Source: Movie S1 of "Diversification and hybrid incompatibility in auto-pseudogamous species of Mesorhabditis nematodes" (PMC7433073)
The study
The authors collect Mesorhabditis strains from around the world, compare their reproductive modes and male traits, cross them, and film embryos from within strains and from crosses. In M. belari, sperm are needed to activate the oocyte. It was already known that embryos are of two kinds: amphimictic (sperm DNA used; males) or gynogenetic (sperm DNA not used; females).

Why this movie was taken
It is one of a set of reference recordings of embryos from within-strain matings, to compare the two kinds of embryo and other species. It shows one wild-type embryo of M. belari strain JU2817, recorded from the one-cell stage. Single panel, time-lapse DIC (transmitted light, grey), with no fluorescent marker; embryos were mounted between slide and coverslip. The printed clock runs from 0 to 1850 s over 371 frames, so about 5 s apart. No scale bar is visible in the frames supplied; recording temperature is not stated.

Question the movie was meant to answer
Which nuclei can be seen in the embryo, and how do they and the cell behave over the recording?

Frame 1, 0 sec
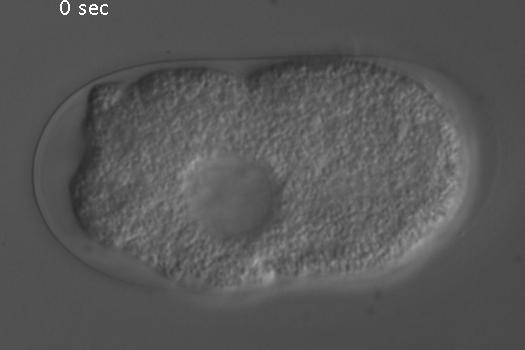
This is a one-cell *Mesorhabditis belari* embryo inside its eggshell, its cytoplasm packed with yolk granules. DIC shows a nucleus as a smooth area because granules are excluded from it. In *C. elegans*, fertilisation triggers completion of meiosis, then oocyte and sperm pronuclei form, swell and meet; sperm-derived centrioles organise the centrosomes that build the first spindle. In *M. belari* sperm always activates the egg, but its DNA is used only in amphimictic embryos, which become males. In gynogenetic embryos the oocyte stays diploid, the sperm DNA remains condensed and unused, and females develop from maternal DNA alone (PMC10456839). The recording tests which nuclei form here and what they do before division.

The embryo is probably past meiosis and in interphase, since one large, round pronucleus with an intact-looking boundary lies off-centre in granular cytoplasm. No second pronucleus is clear in this focal plane. In an amphimictic *M. belari* embryo filmed the same way, a swollen paternal pronucleus already sits near the posterior cortex at this stage, so its absence here favours gynogenesis, although one out of focus is possible. The cortex is contractile: it is lobed and indented on one half, with a notch near mid-cell, while the opposite half is smoother. In *C. elegans* such ruffling accompanies polarisation and marks the future anterior; the same orientation is likely here, but unproven.

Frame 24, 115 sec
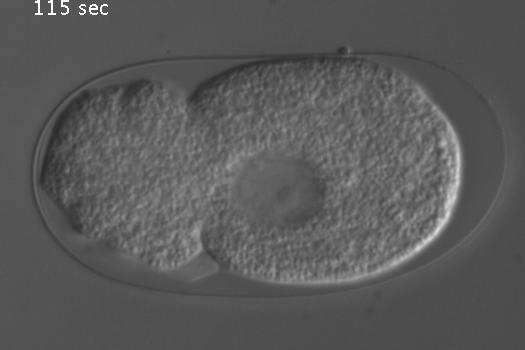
The smooth cortical domain is expanding at the expense of the ruffled one, probably through actomyosin flow. The border between them has tightened into a pseudocleavage furrow: the shallow notches on both sides deepen steadily and shift toward the ruffled end, while that end's cytoplasm spreads out to nearly fill its end of the eggshell. This strengthens the reading of polarisation, with the ruffled half as presumptive anterior. It is not cytokinesis, because the nucleus is still intact and no spindle has formed.

The pronucleus, level with the furrow at first, moves gradually about a tenth of an egg length into the smooth half. Cortical flow one way with central cytoplasm returning the other could carry it; microtubule pulling is the alternative, and faint granule streaks beside it around 40 s fit either. A small spot inside, clearer from about 75 s, may be a nucleolus or chromatin. The clear body outside the cell by the furrow could be a polar body or a membrane bleb. A second pronucleus is still not visible.

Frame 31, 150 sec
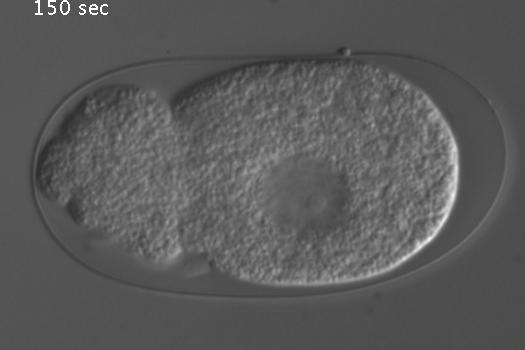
The cortex is still polarising. The smooth domain keeps advancing, and the pseudocleavage furrow moves steadily toward the presumptive anterior, making that lobe smaller and rounder. The furrow has stopped deepening, and its fold nearest the pronucleus is opening into a shallower notch. Contractility there may be starting to relax, while flow still carries the furrow forward.

The pronucleus keeps the same size and an intact-looking boundary as it travels steadily about a twentieth of an egg length further into the smooth half, probably faster than before. In *C. elegans* the oocyte pronucleus also moves posteriorly, drawn toward sperm-derived centrosomes by dynein on microtubules. That could apply here, but no asters are evident and cytoplasmic return flow could contribute.

The internal spot resolves into a small ring that travels with the pronucleus. It is probably a nucleolus: it spans only about a quarter of the pronucleus, whereas in an amphimictic *M. belari* embryo the paternal pronucleus is about two-thirds as wide as the maternal one at this stage and lies posterior to it. No separate second pronucleus is visible, which favours gynogenesis.

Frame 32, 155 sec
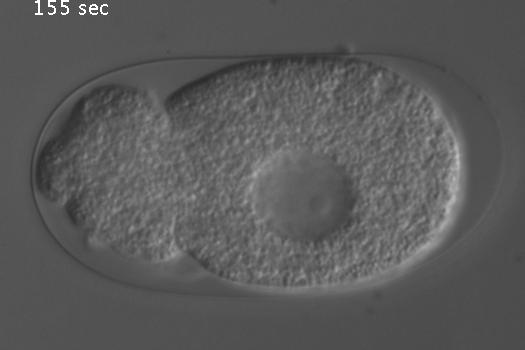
The embryo itself barely changes in these 5 s: it is still polarising, with the pseudocleavage furrow in place and the pronucleus intact in the larger, presumptive posterior part. The pronucleus looks wider and sharper-edged because the focus was shifted, which also blurs the posterior cell edge and eggshell at the same moment; real swelling this fast is unlikely. The change in the furrow's fold nearest the pronucleus may come from the same shift, so I do not read it as further relaxation.

The new plane lies closer to the pronucleus's widest section, so earlier views probably understated its size. It spans roughly a fifth of the eggshell length, fitting a well-swollen interphase pronucleus before envelope breakdown. The small ring remains within its outline, though fainter, which still favours a nucleolus without excluding an overlying body. No separate second pronucleus appears at this depth either, modestly supporting gynogenesis, but two planes do not sample the whole cell.

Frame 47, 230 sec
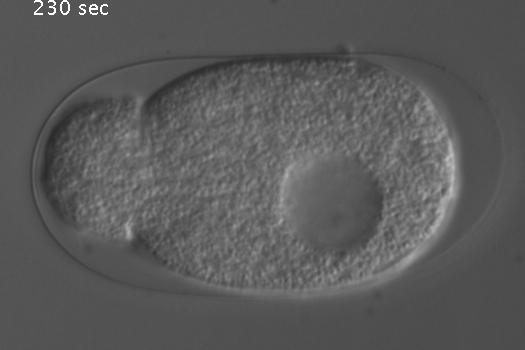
The embryo is still polarising: the pseudocleavage furrow travels steadily toward the presumptive anterior without clearly deepening, squeezing that lobe smaller. The lobe's folds smooth out into a single rounded cap, so ruffling is fading there, while the cleft opposite the pronucleus softens around 180–190 s and then sharpens again. The furrow as a whole is therefore not yet relaxing.

The intact pronucleus moves another twentieth of an egg length toward the posterior, but mostly before about 200 s; then it slows while the furrow keeps going. Return flow alone therefore explains its motion less well. It may be nearing a posterior centrosome, or crowding by the nearby cortex may slow it. Faint rows of granules along the long axis still fit streaming.

The small ring stays inside the pronucleus's outline, shifting slightly, perhaps by rotation. A vague granule-poor patch near the posterior cortex, seen from about 200 s, could be an aster or merely uneven granules. It lacks the smooth, round outline and size of a swollen paternal pronucleus, which in an amphimictic *M. belari* embryo is plain beside the posterior cortex at this stage.

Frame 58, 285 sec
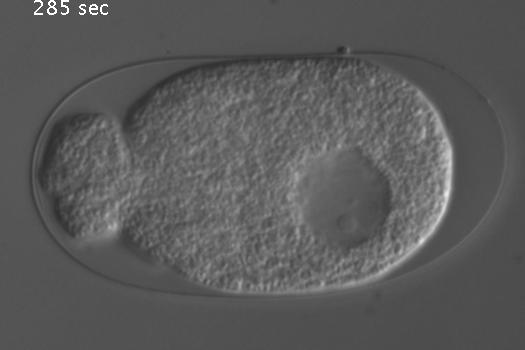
The polarising cortex keeps squeezing the presumptive anterior. The pseudocleavage furrow advances a few hundredths of an egg length and, unlike in the previous interval, tightens again: the neck narrows by roughly a fifth, and the anterior lobe becomes a small, rounded bud. Granular cytoplasm still runs through the neck, so this is not cytokinesis. Actomyosin is probably concentrating in the shrinking contractile cap, with displaced cytoplasm filling the larger posterior part.

The pronucleus drifts only slightly further posteriorly and its envelope still looks intact. By 285 s its outline is less circular and somewhat narrower along the long axis. Microtubule forces or crowding could deform it, but a focus change near the end could also do this by showing a different section.

The ring sharpens from about 260 s and stays inside the pronucleus, strengthening the nucleolus reading. The granule-poor patch near the posterior cortex is no longer distinct, which weakly argues against a persistent paternal nucleus there; no second pronucleus is visible.

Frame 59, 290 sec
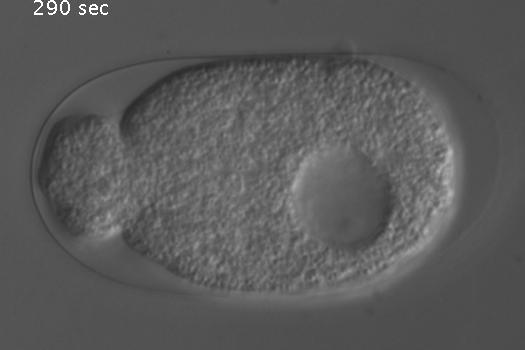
The embryo has not visibly advanced in these 5 s: the pseudocleavage furrow still pinches off the small anterior lobe with its neck open, and the pronucleus remains intact in the posterior. The focal plane changed, blurring the posterior cell edge and eggshell while sharpening the pronuclear boundary, so the slightly larger nuclear outline is not growth.

The new depth is still informative. The pronucleus remains somewhat shorter along the embryo's long axis than across it, so its departure from a circle is probably real, perhaps from crowding by the posterior cortex or microtubule forces, and not just a matter of which section was in view.

The small ring fades to a dark smudge near the nucleus's widest section, so it lies off that level and its sharpening from 260 s was probably focal. It has nevertheless kept within the outline while the pronucleus crossed about a fifth of the egg length, which is hard to explain for a body merely lying over it; a nucleolus remains the best reading. No separate second pronucleus appears at this depth.

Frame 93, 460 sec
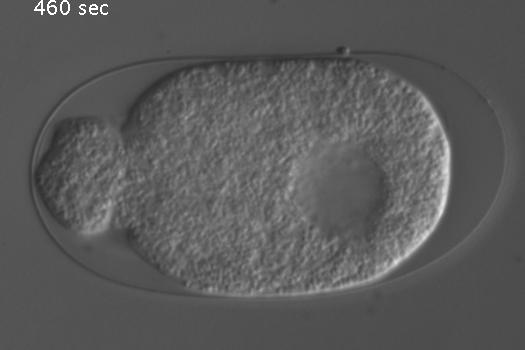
The embryo has moved from active polarisation into a holding phase. The pseudocleavage furrow stops advancing and stays nearly fixed, with granular cytoplasm still continuous behind the small anterior lobe. Cortical flow has probably slowed, while enough tension remains to hold the neck; it has not relaxed.

The pronucleus stops and begins to reverse. It edges slightly posteriorly until about 345 s, pauses, then from about 380 s drifts back toward the anterior and the long axis, by only about 1% of an egg length. This may be the start of centration, which in *C. elegans* is driven by dynein pulling on centrosomal microtubules. Relaxing cytoplasm is an alternative, and no clear asters are evident.

The ring reappears near 320 s, then is lost. By 460 s the nuclear outline is fainter and more ragged, but the eggshell sharpened at the same time, so a drift of focus away from the nucleus's widest section explains this better than early envelope change. No second pronucleus emerges at this depth either, which continues to favour gynogenesis without proving it.

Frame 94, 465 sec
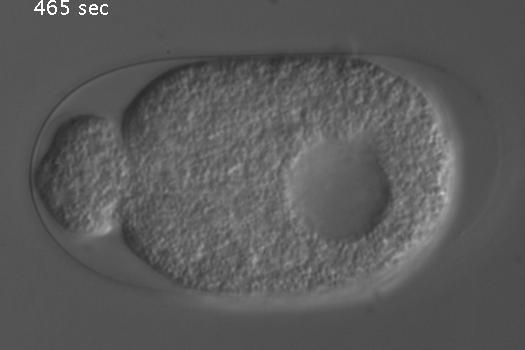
The embryo is still in its holding phase, with the pronucleus intact. A refocus within these 5 s brings the nuclear boundary back as a smooth, sharp edge while the posterior cortex and eggshell blur. The ragged outline at 460 s therefore came from focusing away from the nucleus's widest section, and the apparent enlargement is likewise focal, not swelling.

At this depth the pronucleus is close to circular and a little over a fifth of the eggshell length across. The earlier flattening along the long axis has mostly gone, perhaps because crowding or pulling eased as the pronucleus began to move off the posterior cortex.

Its interior looks uniform, with no ring or condensed chromosomes resolved. Nucleolar loss before mitosis is possible, but the ring also faded at a similar depth at 290 s. The pseudocleavage neck still holds, and no second pronucleus or spindle is visible.

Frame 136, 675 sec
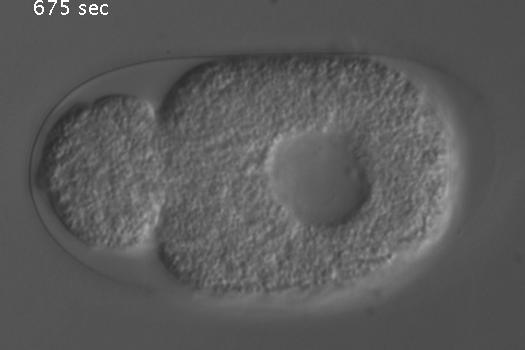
The embryo is now reversing the squeeze on its anterior: the pseudocleavage furrow retreats about 7% of the eggshell length toward the posterior, tilting briefly near 535 s and moving fastest after about 605 s. Its neck widens and the anterior lobe clearly swells, so cytoplasm is flowing back into it. Cortical contractility has probably fallen, although both notches persist. In *C. elegans* this furrow also regresses as the pronuclei centre, well before cytokinesis.

The pronucleus keeps drifting gradually, about 4% of the eggshell length anteriorly and onto the long axis, at nearly constant size, which strengthens the centration reading. Its motion began before the fastest furrow retreat, so refilling flow alone does not explain it. Granule rows fan out from one flank by about 600 s and from the opposite flank, where the outline flattens, by 675 s. Two asters on opposite sides of the pronucleus are therefore likely, as expected if separated centrosomes are pulling it to the centre.

Small spots, one of them ring-like, are visible inside the intact pronucleus from about 470 s, within seconds of the change of depth, so they are probably nucleolar bodies that had been out of focus. Still no second pronucleus is visible.

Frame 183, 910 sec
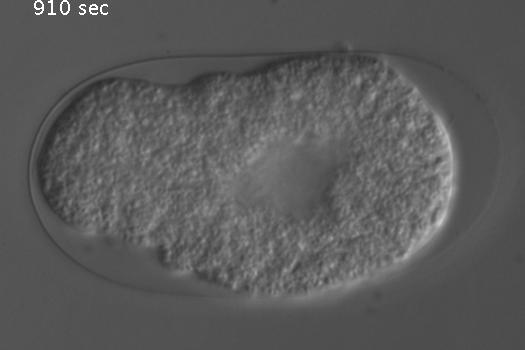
The embryo is probably entering mitosis as its cortex relaxes. The pseudocleavage furrow collapses: transient folds or blebs ripple over the anterior lobe around 755–790 s, then the neck widens by roughly half and cytoplasm refills the anterior. By 910 s only shallow, uneven notches remain, so this furrow has regressed without dividing the cell, as in *C. elegans*.

The pronucleus continues anteriorly by about 6% of the eggshell length, mostly after 800 s. It turns angular by 720–755 s, with granule rows radiating from two opposite corners, so two asters probably press on it. Its section then shrinks by about a third between about 750 and 840 s and its boundary blurs. From about 850 s it is a hazy clear zone stretched into two points, one anterior and one posterior, tilted about 30° to the long axis. Envelope breakdown with early assembly of a bipolar spindle is the likeliest explanation. Focus shifted too, since the eggshell sharpened, but focus alone explains two opposed points poorly. No second pronucleus joined this one in view, which further favours gynogenesis.

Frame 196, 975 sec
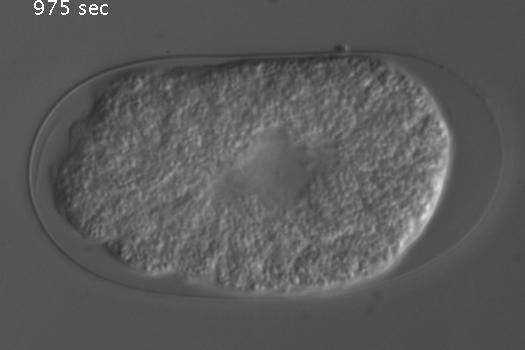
The embryo is assembling its first mitotic spindle and turning it toward the long axis. The former pronucleus loses its remaining rounded outline and becomes a smaller, diamond-shaped clear zone with a tapered corner toward each end of the cell. By about 950–965 s each corner ends in its own small granule-poor patch with rows of yolk granules radiating from it, as expected where a centrosome's microtubule aster excludes and aligns granules, so these are probably the spindle poles, although no chromosome is resolved. The line between them rotates from roughly 25° to about 15° off the long axis, gradually and in both poles together. Pulling on the asters by the cortex or cytoplasm, which turns the spindle in *C. elegans*, is a likely cause. Focus alone would not produce two opposed points, which strengthens the reading of envelope breakdown. The zone shifts about 4% of the eggshell length further anteriorly.

The pseudocleavage furrow does not simply fade: its notch on one side briefly sharpens around 920–955 s, then opens quickly and is nearly gone by 975 s. Meanwhile the anterior cortex ruffles and pulls back from the eggshell, so anterior contractility persists or rebounds, perhaps redistributing cytoplasm to fill the notches. No second nucleus appears in this plane.

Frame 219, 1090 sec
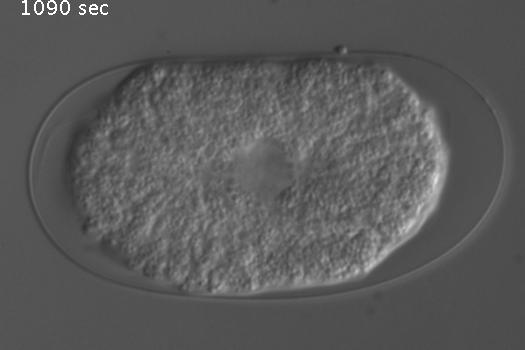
The embryo is probably in prometaphase, finishing the alignment of its first spindle while its cortex changes from ruffling to rounding. Small granule-poor patches with radiating granule rows, the likely poles, flank the central clear zone toward anterior and posterior through about 1085 s. The line between them turns a little further, to about 10° off the long axis by 1060 s, and they stay about a fifth of the eggshell length apart, so nothing shows the pole separation expected of anaphase. From about 1045 s granules come to separate the patches from the centre and only a small, hazy round zone is obvious at 1090 s; focus drift is the likelier cause, since the eggshell sharpens at the same time, and real compaction cannot be claimed. The zone shifts about 3% of the eggshell length anteriorly. No chromosomes are resolved and no second nucleus appears.

The anterior cortex bulges toward the eggshell until about 1015 s, then retracts by about 6% of the eggshell length. A flank notch there deepens again from 995 to 1050 s before smoothing out, so the pseudocleavage notches are slow to disappear. The posterior flank flattens into facets, leaving a shorter, more compact cell. Rising mitotic cortical tension is likely, with astral pulling possible.

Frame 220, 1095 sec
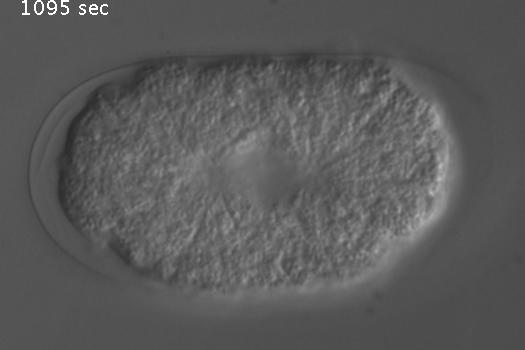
The embryo already has a bipolar first spindle, probably in prometaphase or metaphase. A focus change within these 5 s brings it fully into view, so its sudden clarity is not assembly. The clear zone now tapers toward anterior and posterior, and yolk granules fan out in rows from both ends, as expected where astral microtubules align and exclude them. This is the best evidence so far for two asters. The likely poles lie about a fifth of an eggshell length apart, near mid-cell and nearly along the long axis, completing the rotation that began while the envelope was breaking down. No chromosome separation is resolved, so anaphase cannot be claimed.

The anterior retraction of the last interval may be slightly exaggerated, since that edge lies farther out at this depth. A bipolar spindle does not settle embryo type, because sperm could supply centrosomes even if its DNA is unused. No second nucleus is visible.

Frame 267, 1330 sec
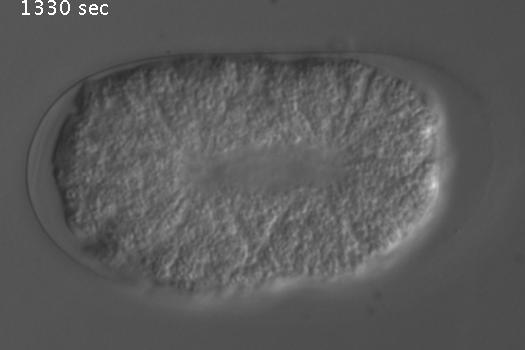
The embryo holds its first spindle in metaphase for over two minutes and then enters anaphase. The granule-poor spindle, asters included, keeps a steady length of about 30% of the eggshell from about 1135 to 1255 s, with a bulge at its equator where the former nuclear zone lies. It then lengthens to about 35% by 1330 s, and between about 1285 and 1305 s the bulge disappears and the zone becomes a slim, parallel-sided bar, so anaphase probably began around 1260–1300 s. Both ends move outward by similar amounts, and the midpoint hardly shifts, so no stronger posterior pulling is evident, unlike in *C. elegans*, where cortical dynein displaces the spindle posteriorly. Granule rows radiating from both ends support two active asters, but no separating chromosome sets are resolved, so anaphase remains an inference.

The anterior cortex stays contractile: a flank notch deepens by 1175 s and opens by 1210 s, the tip turns pointed near 1250 s, then it broadens. The whole spindle is carried about 3% of the eggshell length anteriorly between 1155 and 1195 s and partly back by 1250 s, probably with the cytoplasm. This transient ruffling is not cytokinesis. Shallow mid-cell flank dips at 1330 s could be an early cleavage furrow, but remain too slight to call. No second nucleus appears.

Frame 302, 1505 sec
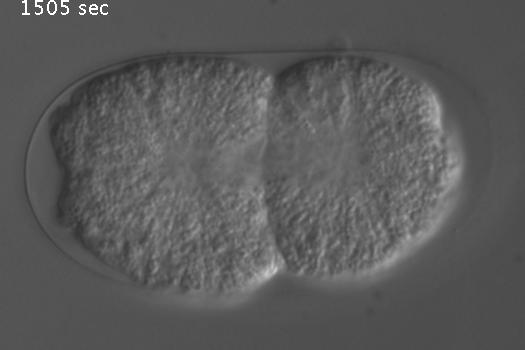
The embryo is dividing into two cells, probably AB (anterior, slightly larger) and P1, as in *C. elegans*. The mid-cell dips at 1330 s were the start of cleavage: the notch on one flank deepens first, by about 1390 s, and the opposite one follows by 1420 s. Ingression then speeds up, and between 1475 and 1505 s a continuous boundary comes to span this plane, although a refocus at 1480 s makes its inner part easier to see. An actomyosin ring positioned by signals from the spindle midzone and asters probably drives this; unlike the pseudocleavage furrow, it cuts across the spindle. Whether the ring has closed at other depths is not shown.

The spindle's clear bar lengthens from about 35% to 41% of the eggshell length by about 1455 s, then splits into one granule-poor area per cell, each with radiating granule rows. This strongly supports anaphase and chromosome segregation, with asters persisting, although no chromosomes or re-formed nuclei are resolved. Transient anterior blebs around 1390 s suggest that cortical tension stays high. The slight size difference follows from the spindle lying a little behind the cell's midpoint, though this is only one plane.

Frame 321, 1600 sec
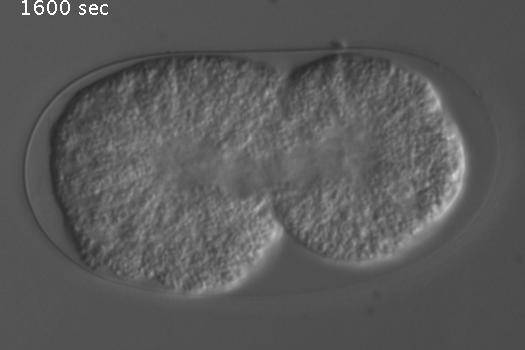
The embryo is late in cytokinesis, probably around telophase, with AB and P1 rounding away from each other. On one flank the cleft between them deepens by about a sixth of the eggshell width, mostly after 1550 s, while the opposite notch opens only near 1600 s. Lopsided closure is likely, as actomyosin rings often constrict off-centre.

The cell boundary stays distinct until about 1570 s, then fades centrally until a granule-poor zone appears continuous between the cells. The sharper eggshell indicates a focus change, so this plane may cut through a still-open bridge or a tilted membrane. Local furrow regression is possible, but the deepening cleft argues against general failure.

The granule-poor area in each cell now has two parts. From about 1535 s an inner, rounded patch lies beside the boundary in both AB and P1, and keeps its place, while an outer patch carries the radiating granule rows. The inner patches are probably where the segregated chromosomes are rebuilding nuclei, and the outer ones the persisting asters; no sharp envelope is resolved. AB's anterior cortex folds into two lobes around 1535–1550 s, then smooths by 1600 s, suggesting that its uneven contractility is subsiding.

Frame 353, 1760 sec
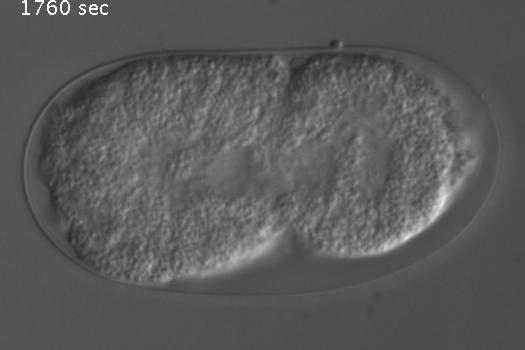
The embryo is leaving its first mitosis: nuclei are taking shape in both daughter cells as the asters reorganise. The inner granule-poor patch beside the boundary becomes rounder and better separated in AB from about 1735 s, clearest at 1760 s. In P1 the inner patch also persists, and granules now divide it from a transverse, slightly curved band farther posterior. These inner areas keep the places they have held since about 1535 s, so they are likely nuclei, although no sharp envelopes are resolved, and the band is probably a flattened centrosome region. In *C. elegans*, cortical pulling flattens the posterior centrosome in this way. AB's radiating granule rows fade late, fitting aster disassembly, though focus also shifts.

A distinct boundary returns by 1655 s and persists to about 1735 s, so the apparent continuity at 1600 s was probably focal or a narrow bridge, not regression. The cells round up, opening both notches, then AB's flank flattens and the cells press together by 1760 s, as expected when mitotic tension drops. Tension does not fall evenly: AB's tip blebs around 1680–1705 s, and P1's posterior cortex blebs increasingly from 1735 s.

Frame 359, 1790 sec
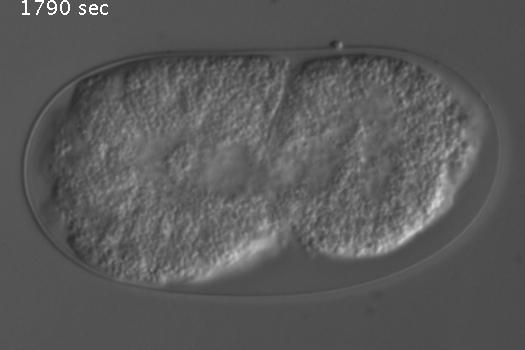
AB is probably completing nuclear re-formation. Its smooth area beside the cell boundary becomes rounder and better outlined, about a tenth of the eggshell length across, as expected when an envelope closes around decondensing chromatin and excludes yolk. A hazier granule-poor patch farther anterior, separated from it by granules, is probably AB's centrosome region. P1's matching inner area stays vague and is no clearer by 1790 s, so its nucleus is less certain. The transverse band behind it breaks into weaker patches as granules move in, fitting disassembly of a flattened centrosome, though a slight focus drift could contribute.

From about 1775 s the membrane between the cells sharpens as a slanting line reaching inward from one flank, and the notch there narrows as the cells press together. This supports successful division. P1's posterior bleb fills with granules and is drawn into a smoother contour by 1790 s, while AB's anterior edge pulls back about 3% of the eggshell length, so cortical contractility persists after mitosis.

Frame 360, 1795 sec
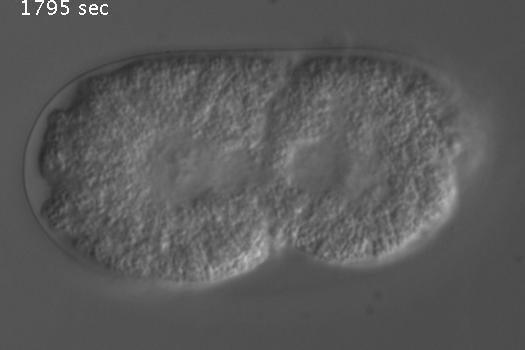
Both daughter cells are probably re-forming nuclei. The embryo itself has barely changed in 5 s: a focus change, which blurs the posterior eggshell and hides the slanting membrane, brings a different depth into view. P1 now has a rounded, granule-poor area beside the cell boundary, roughly an eighth of the eggshell length across, with a sharp edge facing AB. This is probably P1's nucleus, so its vagueness at 1790 s reflected depth and not a delay behind AB. AB's nucleus in turn loses its outline within an elongated granule-poor zone, so the two nuclei probably lie at different depths.

Granule rows still radiate toward the cortex in P1, and more weakly in AB. Some astral microtubules therefore probably persist, and the fading I took for aster disassembly was at least partly focal. AB's anterior cortex looks lobed at this depth, fitting continued contractility, but one frame cannot show new ruffling. No extra nucleus is resolved in either cell.

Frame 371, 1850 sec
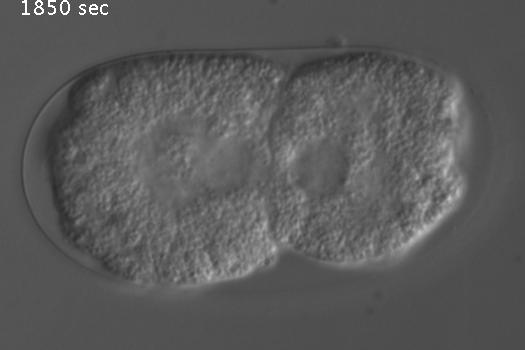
Both daughter cells have now rebuilt a nucleus and are probably entering interphase. P1's nucleus gains a closed, round outline as granules line its posterior side, gradually from 1805 s, as expected once an envelope excludes yolk. AB's becomes distinctly round again only around 1840–1850 s, partly because focus shifts. Each nucleus lies beside the shared boundary and spans about a tenth of the eggshell length. Weak granule-poor zones on their far sides probably mark the centrosome regions, and the fainter granule rows fit shrinking asters.

A continuous, curved boundary now separates AB and P1 from notch to notch, the best evidence that cytokinesis succeeded. AB's lobed anterior cortex smooths and retracts by about 2% of the eggshell length, while P1's posterior clear bleb recedes into a scalloped edge, so its contractility persists.

One nucleus per cell shows orderly division but does not reveal embryo type, because an amphimictic *M. belari* embryo also has one nucleus per daughter at this stage. The evidence for gynogenesis remains the single pronucleus before mitosis. A condensed sperm nucleus set aside in either cell would not be visible without DNA labelling.

